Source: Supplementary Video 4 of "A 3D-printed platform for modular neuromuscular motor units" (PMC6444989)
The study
The authors build two-layer tissue rings in 3D-printed hydrogel molds. Layer 1 is mouse C2C12 skeletal muscle in fibrin/Matrigel; layer 2 adds embryoid bodies containing motor neurons, differentiated from mouse HBG3 (Hb9-GFP) embryonic stem cells. The fused ring is moved onto a stationary 3D-printed hydrogel skeleton, which holds it under static stretch.

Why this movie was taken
To test the ring with drugs on day 9 of co-culture. Glutamate (an excitatory neurotransmitter, used here to stimulate motor neurons) was bath-applied at 200 and then 400 µM, followed by 25 µM curare (blocks nicotinic acetylcholine receptors on muscle). Grayscale stereomicroscope video without fluorescent markers, captured at 5-10 frames per second. Recording began 2 min after each glutamate addition and 10 s after curare. Labels name the drug and dose; the first frame is 200 µM glutamate and the last is curare, so segments are apparently joined, and the printed clock probably restarts in each. Framing differs between segments. White arrows mark regions chosen by the authors. Scale bar 1 mm.

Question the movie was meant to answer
Does the tissue move under each drug condition, where, and how do the amount and rhythm of any movement compare between conditions?

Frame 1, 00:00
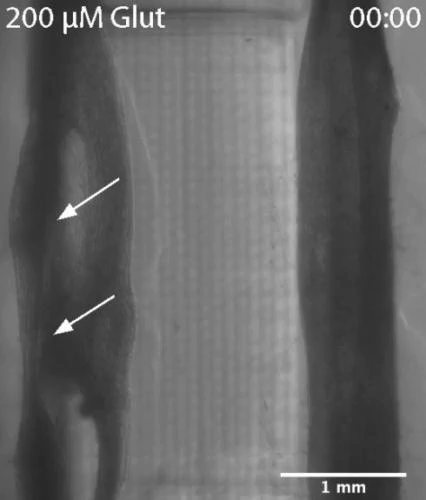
The muscle ring is stretched around a printed hydrogel skeleton, so its two limbs run as thick, light-blocking bands along either side of the translucent, grid-textured beam. C2C12 myoblasts fuse into multinucleated myotubes, and static tension in the compacted fibrin/Matrigel favours their alignment along the limb. Embryoid bodies in the second layer supply motor neurons. If their axons have formed working synapses, glutamate should depolarize the neurons, which release acetylcholine; nicotinic receptors on the myotubes then trigger calcium release and shortening. Curare blocks that last chemical step, so it will test whether any movement depends on nerve-to-muscle transmission or arises in the myotubes themselves, which in other cultures can twitch spontaneously.

At this moment the tissue has been in 200 µM glutamate for about two minutes. The limb marked by the arrows is uneven, divided into strands around thinner or open areas, with fine longitudinal striations along its outer edge that suggest aligned fibres or matrix. The opposite limb is more compact. The thinner strands may bend more readily under local contraction, but that is a guess. Neurons and synapses cannot be identified without markers, and one still frame cannot show whether the muscle is contracting.

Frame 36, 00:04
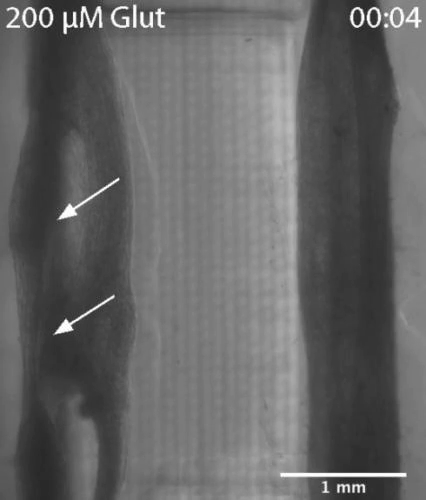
The muscle in the arrowed limb is twitching rhythmically, two minutes into 200 µM glutamate. Seven brief twitches fall in these 4.6 seconds, about one every 0.73 s. In each, the thin outer strand bows inward by about 3–5 µm and is back within some 0.3 s, snapping in faster than it relaxes, as a muscle twitch does. The tissue at its two ends is drawn slightly toward the arrowed segment, so this stretch is probably shortening rather than being pulled.

The opposite limb and the beam do not follow, so the activity is local. Shortening is tiny because the skeleton holds the ring under stretch and the active myotubes work against passive matrix and quiet neighbours. Neighbouring myotubes must fire nearly together to bend a strand this thick.

Motor neurons excited by glutamate could supply that common drive through acetylcholine release. Myotubes can also twitch spontaneously, and no recording before glutamate is shown, so the source is open.

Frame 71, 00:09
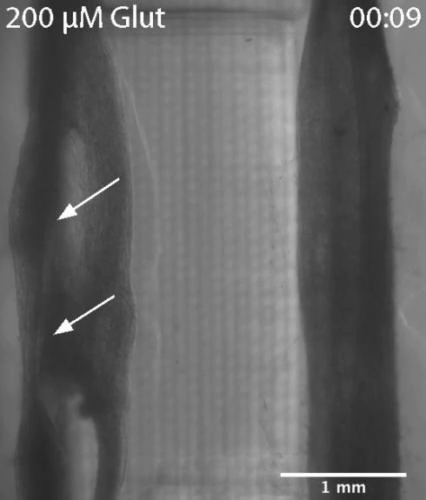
The arrowed muscle strand keeps twitching at the same pace in 200 µM glutamate, with six more twitches in 4.6 seconds. Their spacing stays close to 0.75 s, while their size varies: most bow the strand inward by 3–4 µm, but one near the end is less than half that. A stable rhythm with variable strength suggests that the pacemaker is steady and the number of myotubes answering it changes from beat to beat, although the coarse time sampling also clips some peaks.

The strand relaxes fully between twitches and shows no tetanus, although glutamate is present continuously. Something must therefore turn a steady stimulus into pulses: bursting in the embryoid body neurons, or an oscillation in the myotubes. The rate alone does not identify a neural pacemaker. In another ring from this study, muscle already twitched about 1.5 times per second two hours after embryoid bodies were added, probably too early for working synapses. In a related co-culture, nerve-evoked contraction appeared only at about day 4–5 (PMC7064368).

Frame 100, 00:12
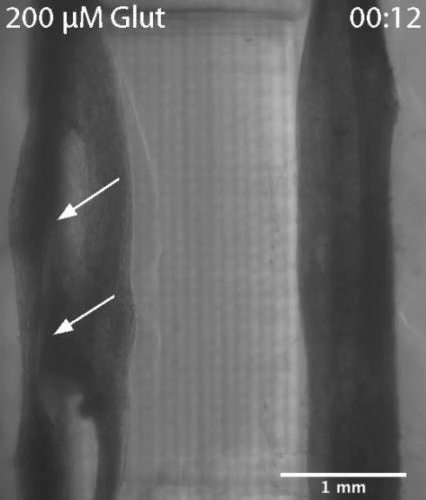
The arrowed strand twitches five more times in these 3.8 seconds, so activity at 200 µM glutamate has neither faded nor built up. Over the whole recording it has made 18 twitches, at about 1.36 per second, with an interval of 0.73 ± 0.04 s. On average each bows the outer edge inward by about 3.5 µm. The blunt projection and the limb's inner margin move with it by only 1–2 µm, which probably reflects passive coupling to the active segment. The opposite limb stays still to within a few tenths of a micrometre.

Such regularity is compatible with glutamate-driven nerve input. In C2C12 muscle innervated by rat spinal cord, 300 µM glutamate made variable spontaneous contractions more consistent in size and timing (PMC7190368). It is equally compatible with a spontaneous muscle rhythm, which some co-cultured muscle strips show before any neuronal stimulation (PMC7064368). This recording gives the reference rate and size for the next dose.

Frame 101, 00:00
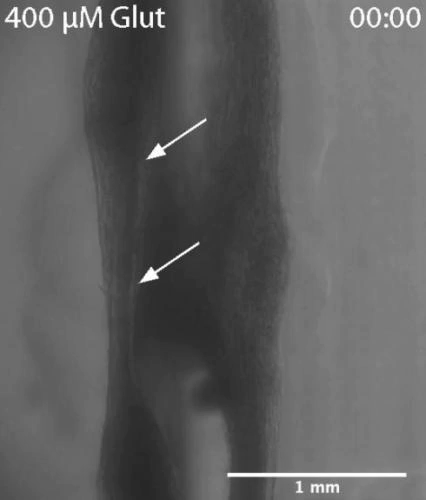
The muscle ring is now in 400 µM glutamate, again about two minutes after addition. This is a new, closer recording of the arrowed limb, so the apparent shift and widening of the tissue are not contraction. The same strands are recognisable, including the blunt projection into the lower opening, and the arrows again mark the inner edge of the thin, striated outer strand. The opposite limb is no longer in view, so activity across the whole ring cannot be judged here.

The higher dose could depolarize motor neurons further. In other neurons, NMDA receptors are nearly saturated well below 200 µM while AMPA receptors are not, and cellular uptake can keep glutamate inside thick tissue below the bath level. Extra drive might therefore bring more neurons, and the myotubes they innervate, past threshold. Stronger desensitization could oppose this. One frame cannot show which prevails; faster or larger twitches of the outer strand than at 200 µM would be the sign to look for.

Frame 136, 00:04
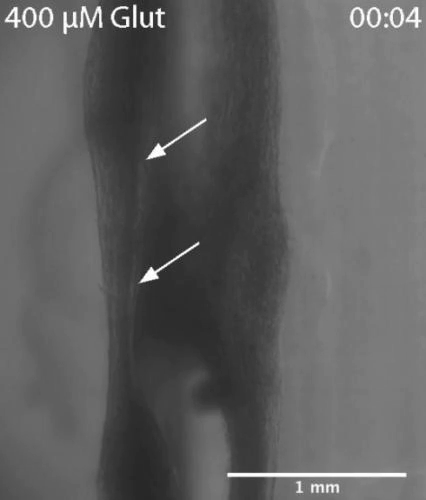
The outer strand twitches six times in these 4.8 seconds at 400 µM glutamate, about once every 0.79 s. Each twitch bows the stretch between the arrows inward by about 4 µm. At the same moments the tissue above and below moves toward that stretch, by roughly 2–3 µm in total over some 1.1 mm. That is about 0.2% shortening along the fibres, which identifies the arrowed segment as the contracting part and the bowing as its consequence.

The rise takes no longer than the 0.14 s between images, and relaxation takes two or three times that, as expected when calcium is released quickly and pumped back more slowly. Contraction remains a series of separate twitches with full relaxation between them.

Doubling the dose has therefore not speeded the rhythm; if anything it is slightly slower than at 200 µM. The neurons may already have been near their maximal response, or the pacing may arise in the myotubes and ignore glutamate.

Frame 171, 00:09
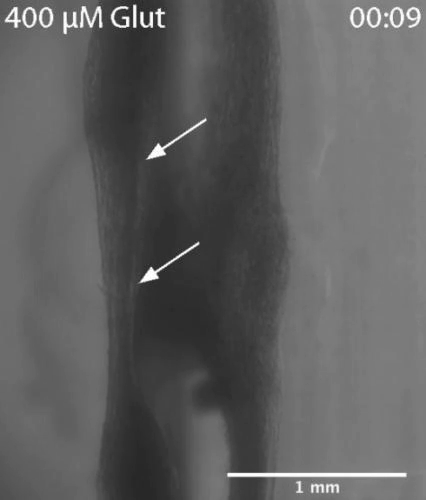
The strand between the arrows twitches six more times in 4.8 seconds of 400 µM glutamate, with the same 0.79 s spacing. Each twitch bows its outer edge by about 3.3–4.5 µm, and the fine striations inside it move by nearly as much, so the full thickness of the strand bends and not just a surface layer. The movement falls off along the limb in both directions, to about a quarter in the thick tissue below the strand.

That decline fits a small group of synchronous myotubes working against stiffer surroundings. Their synchrony could come from motor axons branching onto several fibres, from electrical coupling between immature myotubes, or from one long myotube setting the pace. The movie identifies no axons or junctions to decide between them.

Depolarization block of the motor neurons, a known risk of prolonged glutamate in other neurons, cannot have silenced the tissue, because twitching continues. It could still limit how much a higher dose adds.

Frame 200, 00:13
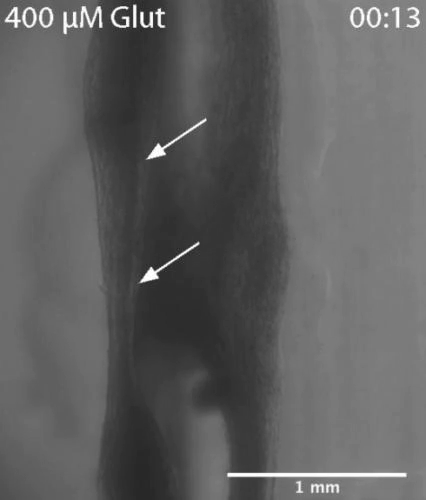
The outer strand completes five more twitches in these 3.9 seconds, so the rhythm lasts through the 13-second recording at 400 µM glutamate without fatigue or acceleration. In total it has made 17 twitches, at about 1.26 per second (interval 0.79 ± 0.03 s), compared with 1.36 per second at 200 µM. The twitches look slightly larger and more uniform, about 4.0–4.4 µm against 3.5 µm. A different focus and magnification could account for part of that gain.

A stronger excitatory drive would be expected to raise the rate if the neurons set the pace and were not already saturated. A nearly unchanged rate with somewhat fuller twitches could mean that a few more myotubes join each beat, but this is a guess.

These cells clearly have enough ordered sarcomeres to contract. Whether they have working synapses remains open, because a rhythm at both doses with no drug-free baseline cannot separate nerve-driven from spontaneous activity. Blocking the acetylcholine receptors is the informative next test.

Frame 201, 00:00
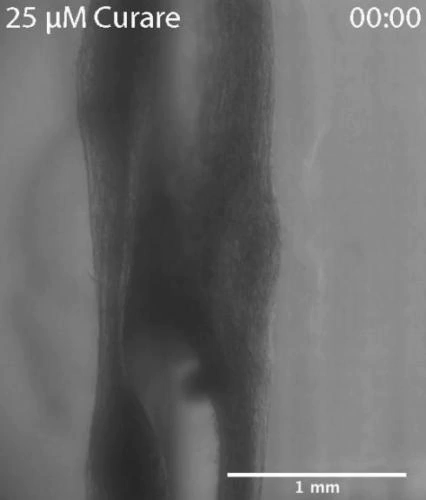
Curare has now been in the bath for about ten seconds, where it competes with acetylcholine for the myotubes' nicotinic receptors. It should leave motor neuron firing and transmitter release largely intact, along with the myotubes' own ability to contract, so any movement that persists could be spontaneous. This is a new recording: tissue and hydrogel features are displaced together, so the shift is not contraction.

The outer strand, the openings and the blunt projection keep almost the same arrangement as in 400 µM glutamate. Curare has therefore not visibly slackened the limb, which fits a shape held mainly by compacted matrix and static stretch rather than by nerve-driven tone.

Block may still be incomplete. The strand is about 0.2 mm across, so diffusion to its core probably takes roughly ten seconds, and minutes in the thicker tissue. The authors place no arrows here, perhaps because they saw no movement, but one frame cannot confirm that.

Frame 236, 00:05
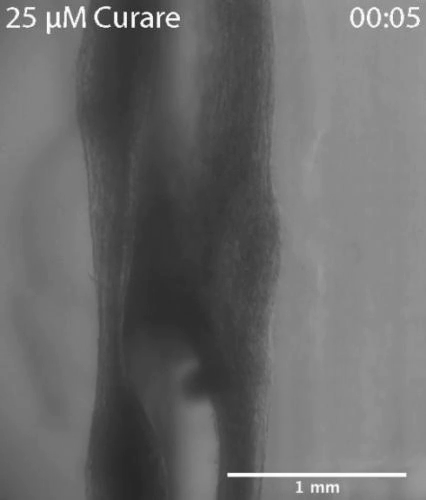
The muscle strand has stopped twitching under curare. In these five seconds, 10–15 s after the drug went in, glutamate's rhythm would have given six or seven twitches, and none appears. The strand's outer edge stays within about 1 µm of its resting position, against roughly 4 µm for each twitch at 400 µM, so one full-sized twitch would stand out.

Curare acts at the acetylcholine receptor and spares voltage-gated channels, calcium release and the contractile proteins. Loss of the rhythm therefore suggests that the myotubes needed acetylcholine, most simply from motor neurons. In other fibrin-based muscle, 100 µM tubocurarine reduced spontaneous twitching only in constructs co-cultured with motor neurons, not in muscle alone (PMC4605379).

The inference is not complete. The interval between recordings is unknown, and fluid addition or a natural pause could also have stopped the strand. In other muscle preparations curare acts at low micromolar concentrations, so 25 µM is probably ample at the surface, and the abruptness fits a thin, accessible strand.

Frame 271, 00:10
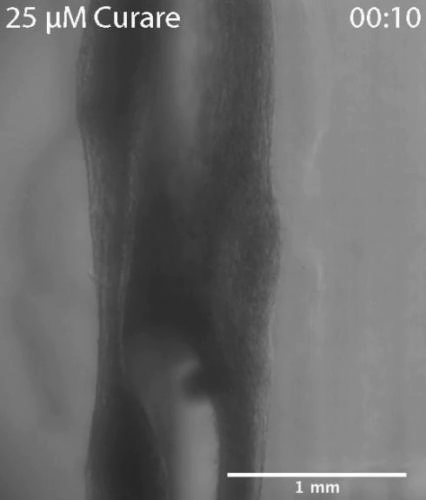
The muscle strand remains still as curare exposure reaches about 20 seconds, with no twitch in these five seconds and no sign of a slower rhythm replacing the lost one. Twitches half the size of those in 400 µM glutamate should have been detectable. No other part of the limb in view has become active.

The tissue does not slacken gradually either. Between twitches the strand already rested in the same form, so that resting shape probably depends on matrix, static stretch and passive cell tension, while acetylcholine-dependent activity supplied only the brief shortenings.

Because curare leaves myotube excitability intact, a pacemaker within these fibres should have kept them beating unless it needed acetylcholine receptors. Acetylcholine-like compounds released by myotubes themselves have been proposed to drive twitching in cultures without nerve (PMC4605379), so block by curare does not strictly prove a neural source. Deeper synapses may be less blocked, yet no residual contraction reveals them.

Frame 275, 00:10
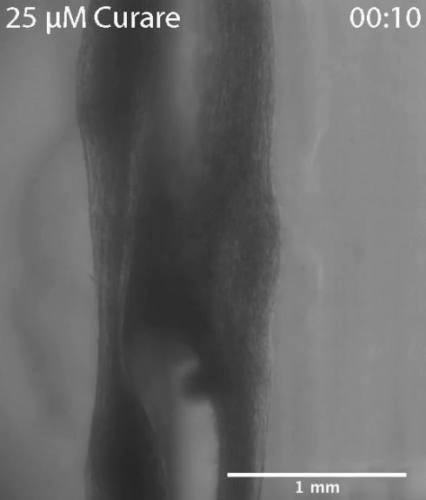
The muscle strand is still quiet in the last half second under curare. This is shorter than one interval of the earlier rhythm, so alone it would exclude little, but it completes more than ten seconds in which not one twitch of the earlier size occurs. At the pace seen in 400 µM glutamate, about 13 would have been expected.

The myotubes thus went from regular twitching to none after their nicotinic receptors were blocked. That fits transmission from motor neurons, with the muscle having little independent rhythm left at this age. What the recordings lack is a drug-free baseline, a continuous view across the addition, a vehicle addition and recovery after washout. Without these, a spontaneous pause or a disturbance from handling remains possible. Direct electrical stimulation under curare would show whether the fibres can still contract, which is needed to place the block at the synapse.

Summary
In this ring, motor neurons from the embryoid bodies should, when glutamate depolarizes them, release acetylcholine onto C2C12 myotubes, whose nicotinic receptors trigger contraction; curare blocks that last step. The movie shows the muscle but identifies no neurons or synapses. In 200 µM glutamate (00:00–00:12) the arrowed outer strand twitches 18 times, bowing inward by about 3.5 µm each time, while the opposite limb and the beam stay still. In 400 µM (00:00–00:13) the same strand twitches 17 times, by about 4 µm, and the tissue at its ends is drawn toward the arrowed segment. From about 10 to 20 seconds after curare (00:00–00:10) no twitch is seen.

The movements are only a few micrometres because the skeleton holds the ring nearly isometric and only part of one limb is active. Each twitch is over in about 0.3 s, with full relaxation between twitches and no tetanus. The steady resting shape probably rests on compacted matrix, passive cell tension and static stretch.

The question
The tissue moves in both glutamate doses, mainly along the thin outer strand marked by the arrows, and not detectably under curare. The rhythm is regular at both doses: about 1.36 twitches per second at 200 µM (interval 0.73 ± 0.04 s) and 1.26 per second at 400 µM (0.79 ± 0.03 s). Twitches are perhaps 10–25% larger at the higher dose, though focus and magnification differ. The authors' caption reports that frequency rises with glutamate; these two recordings, about 13 s each, do not show a rise.

The stop under curare supports a need for acetylcholine receptors and so, probably, nerve-to-muscle transmission. It does not prove that glutamate started the rhythm, since no drug-free baseline, vehicle addition or washout is shown.

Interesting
1. The rhythm hardly depends on dose and resembles one that needs no nerve. In another ring from this study, muscle twitched about 1.5 times per second two hours after embryoid bodies were added, probably too early for synapses, and about 0.5 times per second at 24 hours. Glutamate may be modulating an existing rhythm; I am moderately confident that this cannot be excluded. Recording the same ring before glutamate, then with AMPA and NMDA receptor blockers, would test it.

2. Contraction is concentrated in one strand, with about 0.2% shortening along it, while the compact opposite limb is still at 200 µM. The strand may hold the best innervated myotubes, or may simply be thin enough to bend. The location is clear; the cause is a guess. Calcium imaging of both limbs, followed by Hb9-GFP, myosin and acetylcholine receptor staining, would separate these.

3. Curare removes the twitches but leaves the limb's resting form almost unchanged, suggesting that nerve-driven activity adds little resting tone. I am moderately sure, over seconds only. Force measurement during curare, then blebbistatin and finally cell lysis, would separate nerve-driven, actomyosin and matrix tension.

